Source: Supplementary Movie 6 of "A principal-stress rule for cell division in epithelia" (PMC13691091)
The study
The authors grow epithelial monolayers on soft, bead-coated substrates, measure the traction forces the cells exert, infer the stress within the cell sheet from them (Bayesian inversion stress microscopy), and ask how mechanical stress and cell division relate to each other.

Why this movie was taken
Most of the work uses MDCK cells; this movie shows another cell line, human mammary gland MCF10A, with no drug treatment described. Bottom left: phase contrast of the confluent monolayer, with clock (h:min) and scale bar (80 µm). Top left: map of isotropic stress, -2000 to 2000 Pa.µm (red positive, tension; blue negative, compression). Top right: map of anisotropic stress, the half-difference between the two principal stresses, 0 to 2000 Pa.µm (dark blue low, pale yellow high); red lines give the local principal stress orientation. Bottom right: colour bars only. The maps are calculated, not fluorescence. One frame every 10 min, for 23 h 20 min.

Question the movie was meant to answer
How do the monolayer and the size, pattern and orientation of its isotropic and anisotropic stress behave over about a day in MCF10A cells?

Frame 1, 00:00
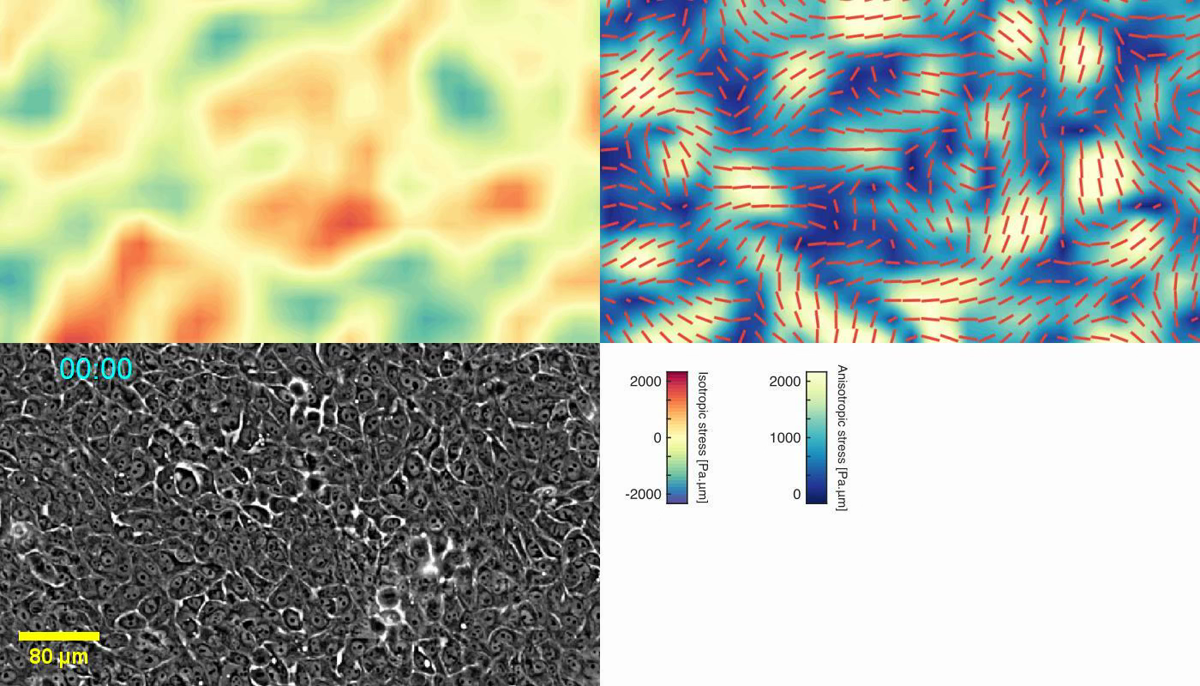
MCF10A mammary epithelial cells form a confluent sheet here, with polygonal cells pressed together and nuclei and nucleoli visible in phase. In such sheets, actomyosin contracts each cell, cadherin junctions pass the force to neighbours, and integrin adhesions pull on the soft substrate. Bead displacements report that traction, and the sheet's internal stress is inferred from it. Isotropic stress says whether a region is stretched or squeezed; anisotropic stress says how strongly it is pulled along one axis over the other. The experiment asks how these stresses evolve over a day in cells that can still divide, move and be lost.

At the start the sheet is already mechanically patchy. Islands under tension, the strongest reaching about 1600 Pa.µm, sit among compressed pockets. Each spans roughly 50–150 µm, several cells across, so neighbours probably share load collectively. Anisotropic stress reaches the top of its scale in places and averages about 1000 Pa.µm, roughly twice the mean size of the isotropic part. Its axes align within local domains but not across the whole sheet, and they turn sharply where anisotropy is low, as expected when no direction dominates. One rounded cell beside the phase-bright cluster carries a dark central bar, as a metaphase plate would, so it is probably in mitosis; other rounded cells could be dividing or being extruded.

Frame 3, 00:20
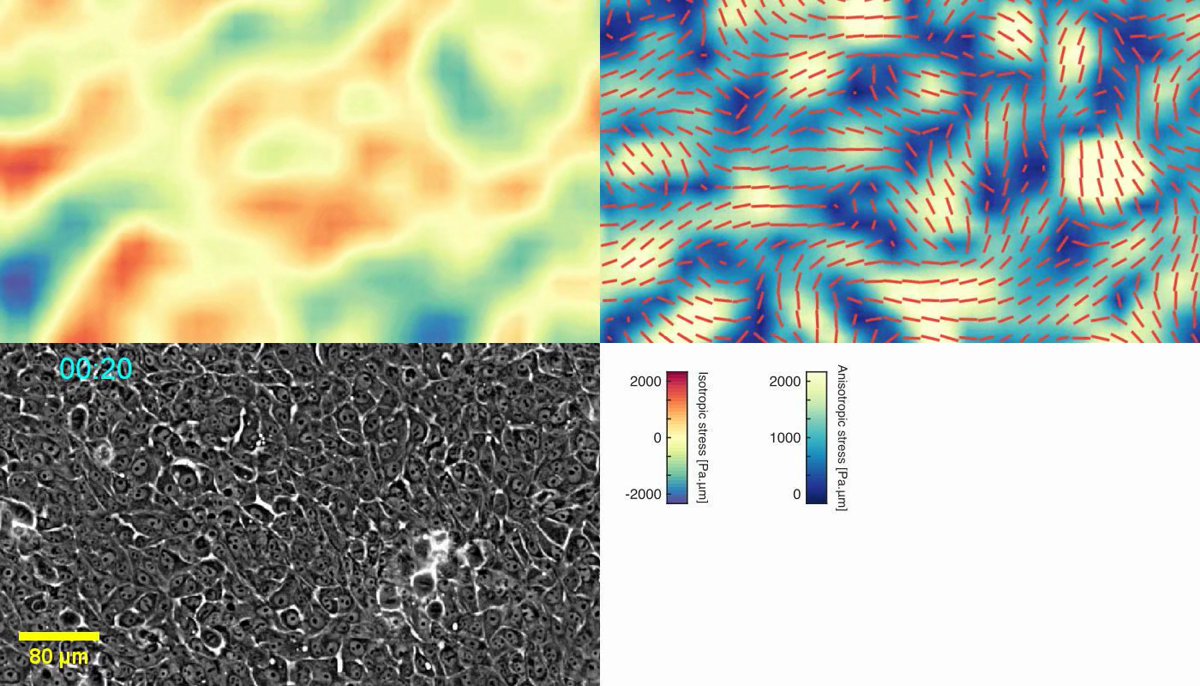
The sheet keeps its large-scale stress pattern while reloading sharply in one region. The broad central tension island and the elongated compressed pocket persist for 20 minutes, although the island's peak softens. At the left margin, a pocket that is already compressed deepens first and reaches about −2000 Pa.µm; mostly after 00:10, the patch just above it then goes from weak to strong tension, about 1600 Pa.µm. Stress axes in this region also reorient. Crowded cells beside contracting neighbours could produce such a pair. The tense patch overlaps phase-bright, rounded cells, so their shape change or loss may contribute, but stress inference is least certain at the border. A second pocket at the lower margin deepens in parallel.

Elsewhere, one highly anisotropic domain broadens with its axis kept, while another nearby fades, so directional pulling is redistributed rather than uniformly raised. The cells show no matching large rearrangement, suggesting that force changes faster than packing. Beside the phase-bright cluster, the rounded cell with a central bar replaces it with two parallel plates at 00:20, so at least one cell is dividing here. Other bright rounded bodies come and go between frames and could be loose cells above the sheet.

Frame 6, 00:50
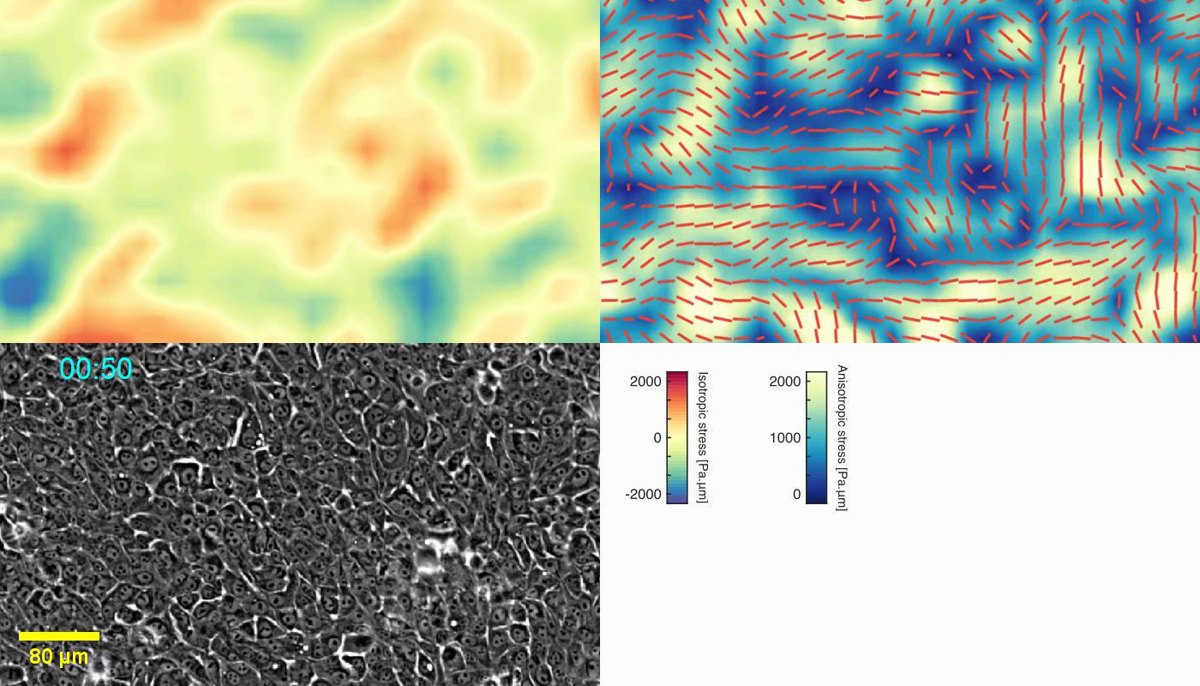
The sheet is relaxing its broad central tension and keeping it in smaller foci, while much of its directional order survives. Between 00:20 and 00:40 the central island fades toward neutral. By 00:50 its strongest remnant has built up beside the phase-bright cell cluster, with a compressed pocket persisting below. Meanwhile that cluster loses several of its large rounded outlines. At least one, and probably two, of these rounded cells at the cluster's lower side were in mitosis: each shows a plate-like bar and then flattens within 10–20 minutes, so division explains part of the loss. The rest may be leaving the sheet, respreading or lifting out of focus, and the link to the nearby tension is only spatial. Two other cells, in the upper left and mid-sheet, round up and split at 00:30 and 00:40, so the sheet is actively proliferating.

The left-hand tension–compression pair has now lasted 30 minutes, with its tensile peak moving inward from the margin, so it is less likely to be momentary noise.

The strongest anisotropic domain shrinks yet keeps its axis, and the long aligned band in the lower sheet persists. Stress orientation therefore seems to outlast stress magnitude here, perhaps because actomyosin alignment and cell shape change more slowly than contractility.

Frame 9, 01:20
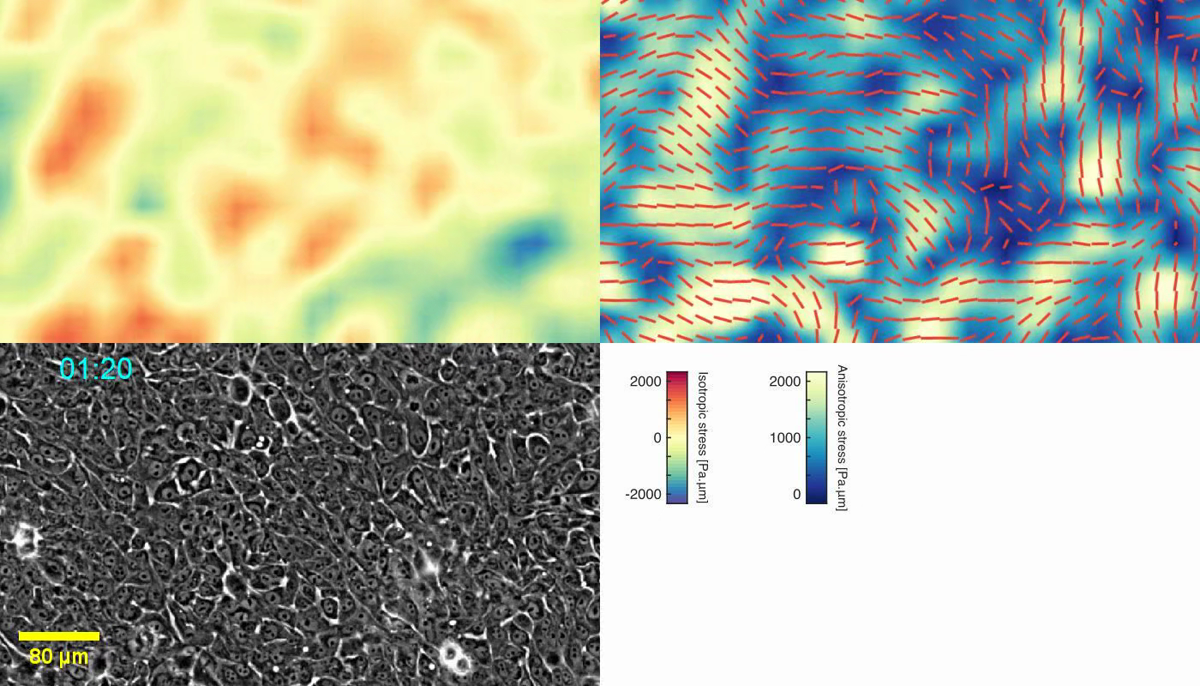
The sheet moves its load between neighbourhoods, with only a modest rise in its average isotropic stress. The left tensile patch grows and strengthens, mostly between 01:10 and 01:20, although the compressed region below it has largely faded. The two can therefore vary separately, which weakens my idea of a coupled pair. On the other side, compression weakens in one pocket and deepens in the neighbouring one, to about −1900 Pa.µm, so load may be shifting between cell groups.

Tension beside the phase-bright cluster lasts until 01:10, then drops by 01:20 as those cells lose their bright outlines. The timing strengthens the link but does not say which leads, or whether the cells left or respread.

A new, compact, highly anisotropic domain appears at 01:10 and intensifies, with its axis close to the existing local direction. Cells there probably contract more along an axis already set. Two cells in the upper right divide, at 01:00 and 01:10, each rounding up and separating into two adjacent bodies. Lower in the sheet, one large rounded cell at 01:10 is replaced by a bright rounded pair at 01:20; this is probably also a division, its daughters standing above the sheet.

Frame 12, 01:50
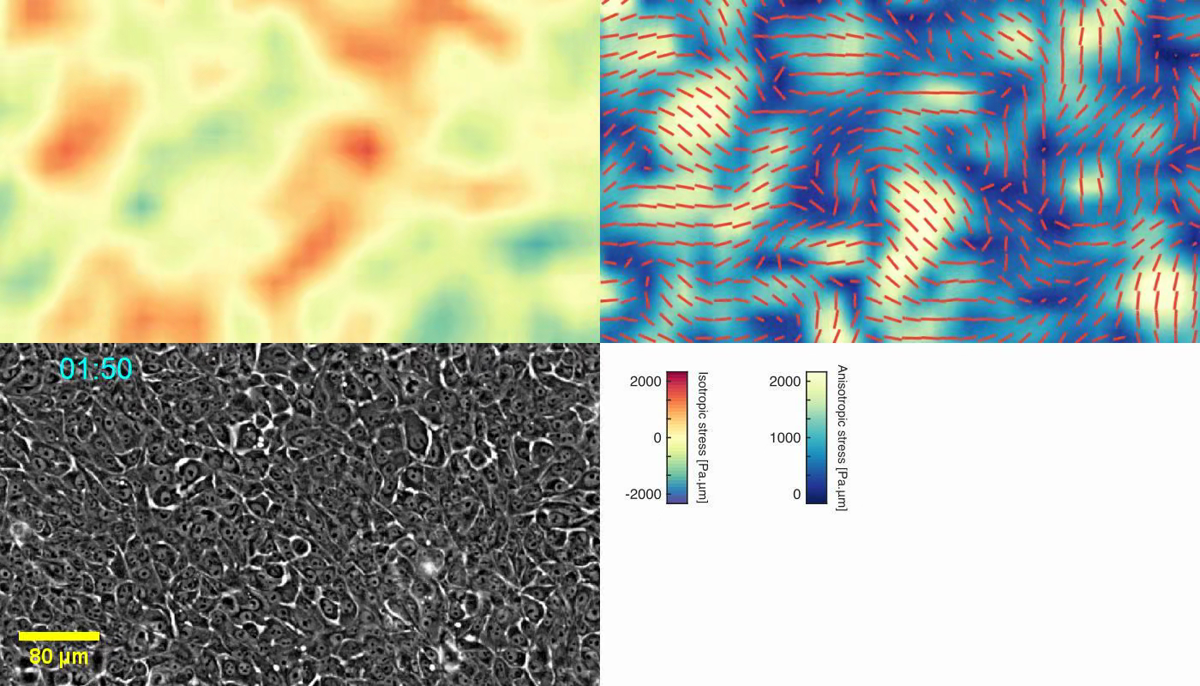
Groups of cells in the mid-sheet are joining their separate tension foci into one load-bearing band. By 01:40 the foci merge into an oblique band more than 100 µm long, and the region above it also tenses. The band's lower part eases by 01:50, while the left tensile patch persists. The main compressed pocket weakens throughout and the sheet's average stress turns slightly tensile, so redistribution is only part of the change.

Within the lower band, a small anisotropic domain expands until 01:40 and then holds, keeping its axis. That axis runs across the band rather than along it. Neighbouring cells are probably pulling in parallel, side by side, rather than forming one contractile cable. The compact domain from 01:10 fades, as does much of the aligned lower band, where some axes turn, so orientation is less durable than I suggested.

The bright pair loses its two round outlines by 01:40 and is faint at 01:50, as expected if daughters settle back into the sheet. Several further cells round up and split at 01:30–01:40, including two neighbours in the upper sheet and one in the far lower right. The last sits in compressed surroundings, so division is not confined to tense regions.

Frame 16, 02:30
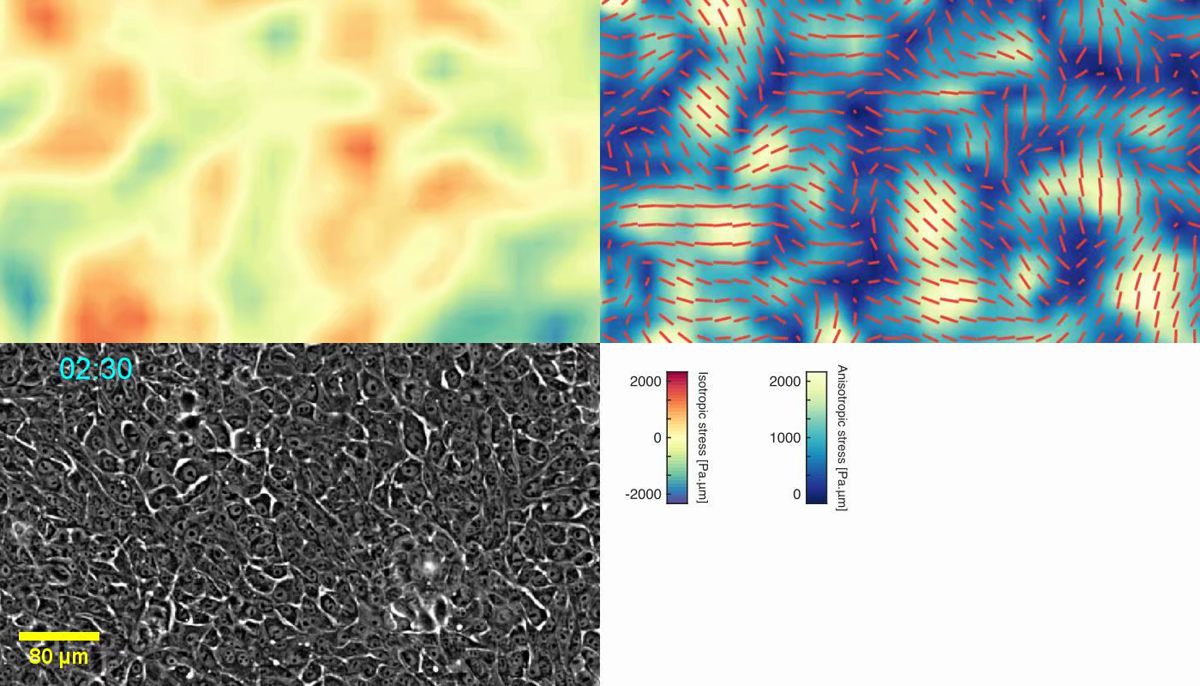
The sheet breaks up its mid-sheet tension band while several of its cells divide. The band's upper end peaks at 02:00, then fades. Its lower arm becomes broad and diffuse, leaving one persistent focus and new tension beside it. The merged band was therefore a transient sharing of load. After 02:10 the left tensile patch also weakens, while compression builds below it and spreads in the opposite lower corner.

The central anisotropic domain keeps its axis throughout, and an arch of strong anisotropy with turning axes forms around a weakly anisotropic core. Neighbours pulling around a less loaded group could produce this, but the cause is not visible.

In the upper-left sheet, a cell is strongly rounded at 02:20 and split into two compact bodies at 02:30. Isotropic stress there is mildly tensile, about 400–500 Pa.µm, before the split and close to neutral at it, so the dividing cell's surroundings may relax. At least six other cells round and split between 02:00 and 02:30, in tense, neutral and compressed surroundings alike, including one near the fading upper end of the band. A bright round cell near the left patch seems paired at 02:10, then blends in.

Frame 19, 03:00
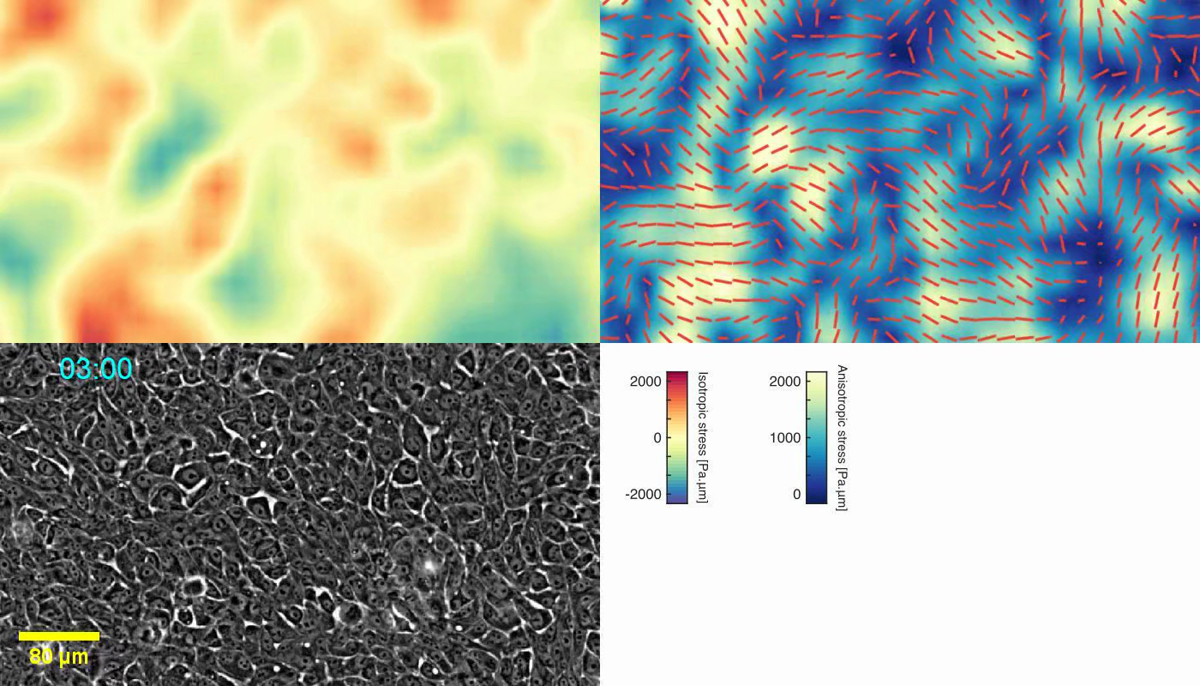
The sheet is building a sharp boundary between squeezed and stretched cells while its central load decays. A compressed pocket, left of centre, deepens to about −1500 Pa.µm by 02:50 and holds, as the neighbouring tension focus climbs to about 1200 Pa.µm. Both sites become strongly anisotropic, with differently tilted axes. In the compressed pocket, anisotropy exceeds the size of the isotropic value by 03:00, so those cells are probably still pulled along one axis while squeezed across it; compression here does not mean uniform crowding. Neighbours contracting against each other could produce this. A second pocket below deepens until 02:50, then eases.

The lower-left tensile patch spikes at 02:40 and relaxes, though it lies at the less certain border, while the central foci and right-hand arch weaken. The central domain again loses strength but keeps its axis.

By 02:50 two large rounded cells stand out lower in the sheet, one near the tense focus, and both persist at 03:00. They are probably in mitosis, but no split is visible yet. The earlier compact pair is indistinct by 02:40; other dividing cells in this sheet also blend in within 10–20 minutes of splitting, so this fits daughters respreading.

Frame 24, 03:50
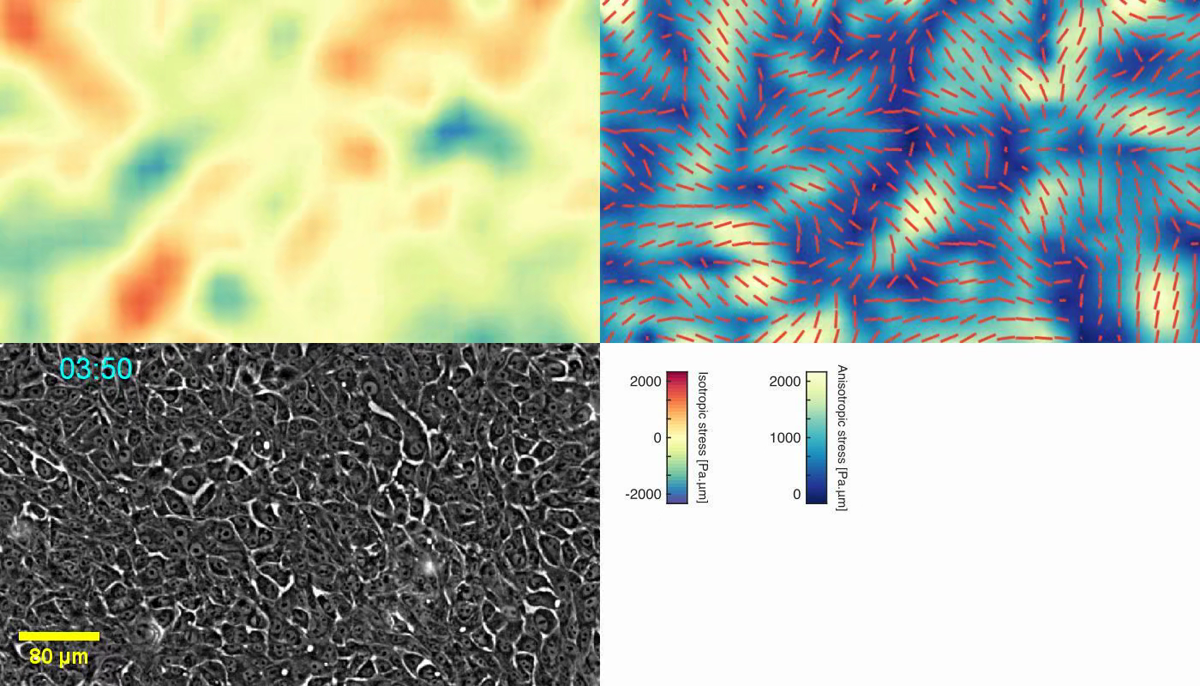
The sheet relaxes the tensile side of its sharp stress boundary while several cells divide. The rounded cell at the lower end of that tense focus becomes a bright apposed pair at 03:10 and blends into the sheet by 03:40. The focus begins to fall in the same ten minutes, from about 1200 to under 900 Pa.µm, and is nearly gone by 03:30, so its relaxation coincides with the split; the frames do not say which leads. The neighbouring compression persists, so the two sides vary independently. The second rounded cell also divides: a bright septum separates two cells at 03:20. Four more cells split at 03:30–03:40, one beside the left compressed pocket and one in the compressed lower right, so division happens under tension and compression alike.

On the opposite side, two weak compressed pockets join and deepen, fastest between 03:40 and 03:50, to about −1800 Pa.µm. Anisotropy there is only moderate, so these cells are squeezed more evenly than those in the left pocket at 03:00. Nearby phase-bright borders lengthen, perhaps as junctions or cell shapes change. The central anisotropic domain narrows but keeps its oblique axis.

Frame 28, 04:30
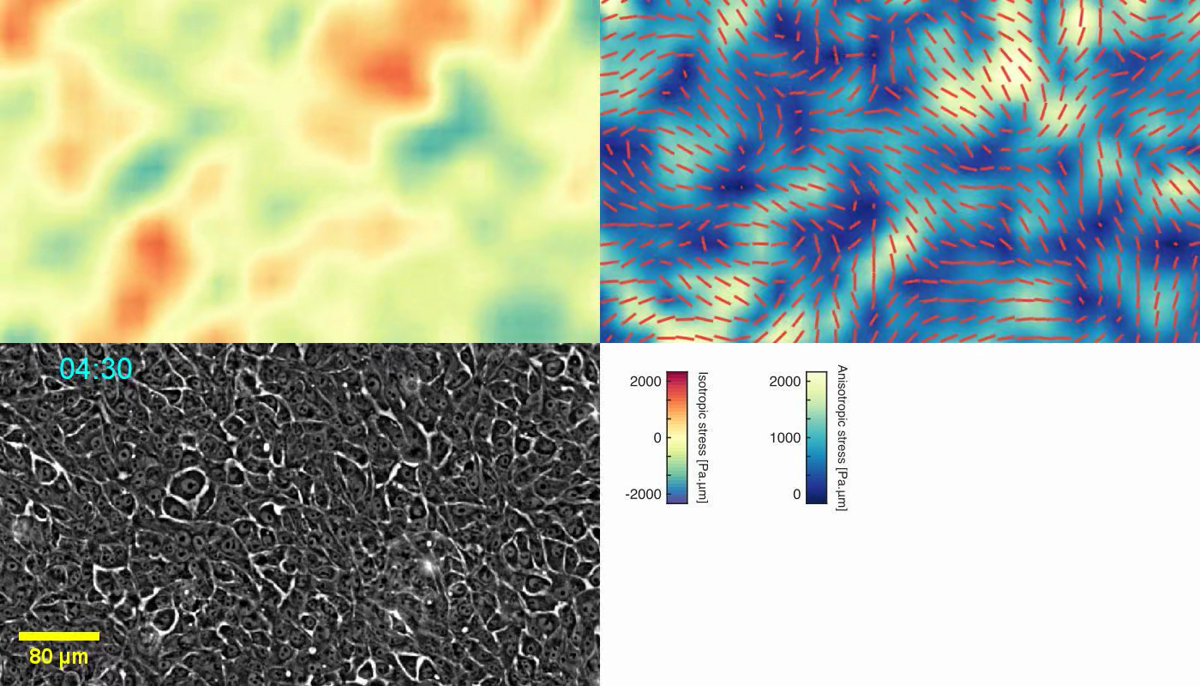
The sheet is building a new steep boundary between stretched and squeezed cells, this time in its upper right. Tension there grows over the whole interval to well above 1000 Pa.µm, while the adjoining compressed pocket is deepest at 04:10 and then eases, so again the two sides do not rise and fall together. Anisotropy strengthens along the tense side with a steady oblique axis. The thick phase-bright borders in this region thin as tension rises; cells may be flattening or closing their contacts as they pull, but the link is only spatial.

Strong anisotropy in the central domain moves toward its lower end, where axes lie nearly vertical. My "keeps its axis" therefore held only for the upper part, which is now weakening.

Beside the persistent left compressed pocket, a large cell gains a nearly complete bright outline. Its nucleus and nucleolus stay visible, so it is probably in interphase rather than rounding for mitosis. One cell does divide at 04:00, to the right of the upper-right compressed pocket, so divisions continue but look sparser than in the previous hours.

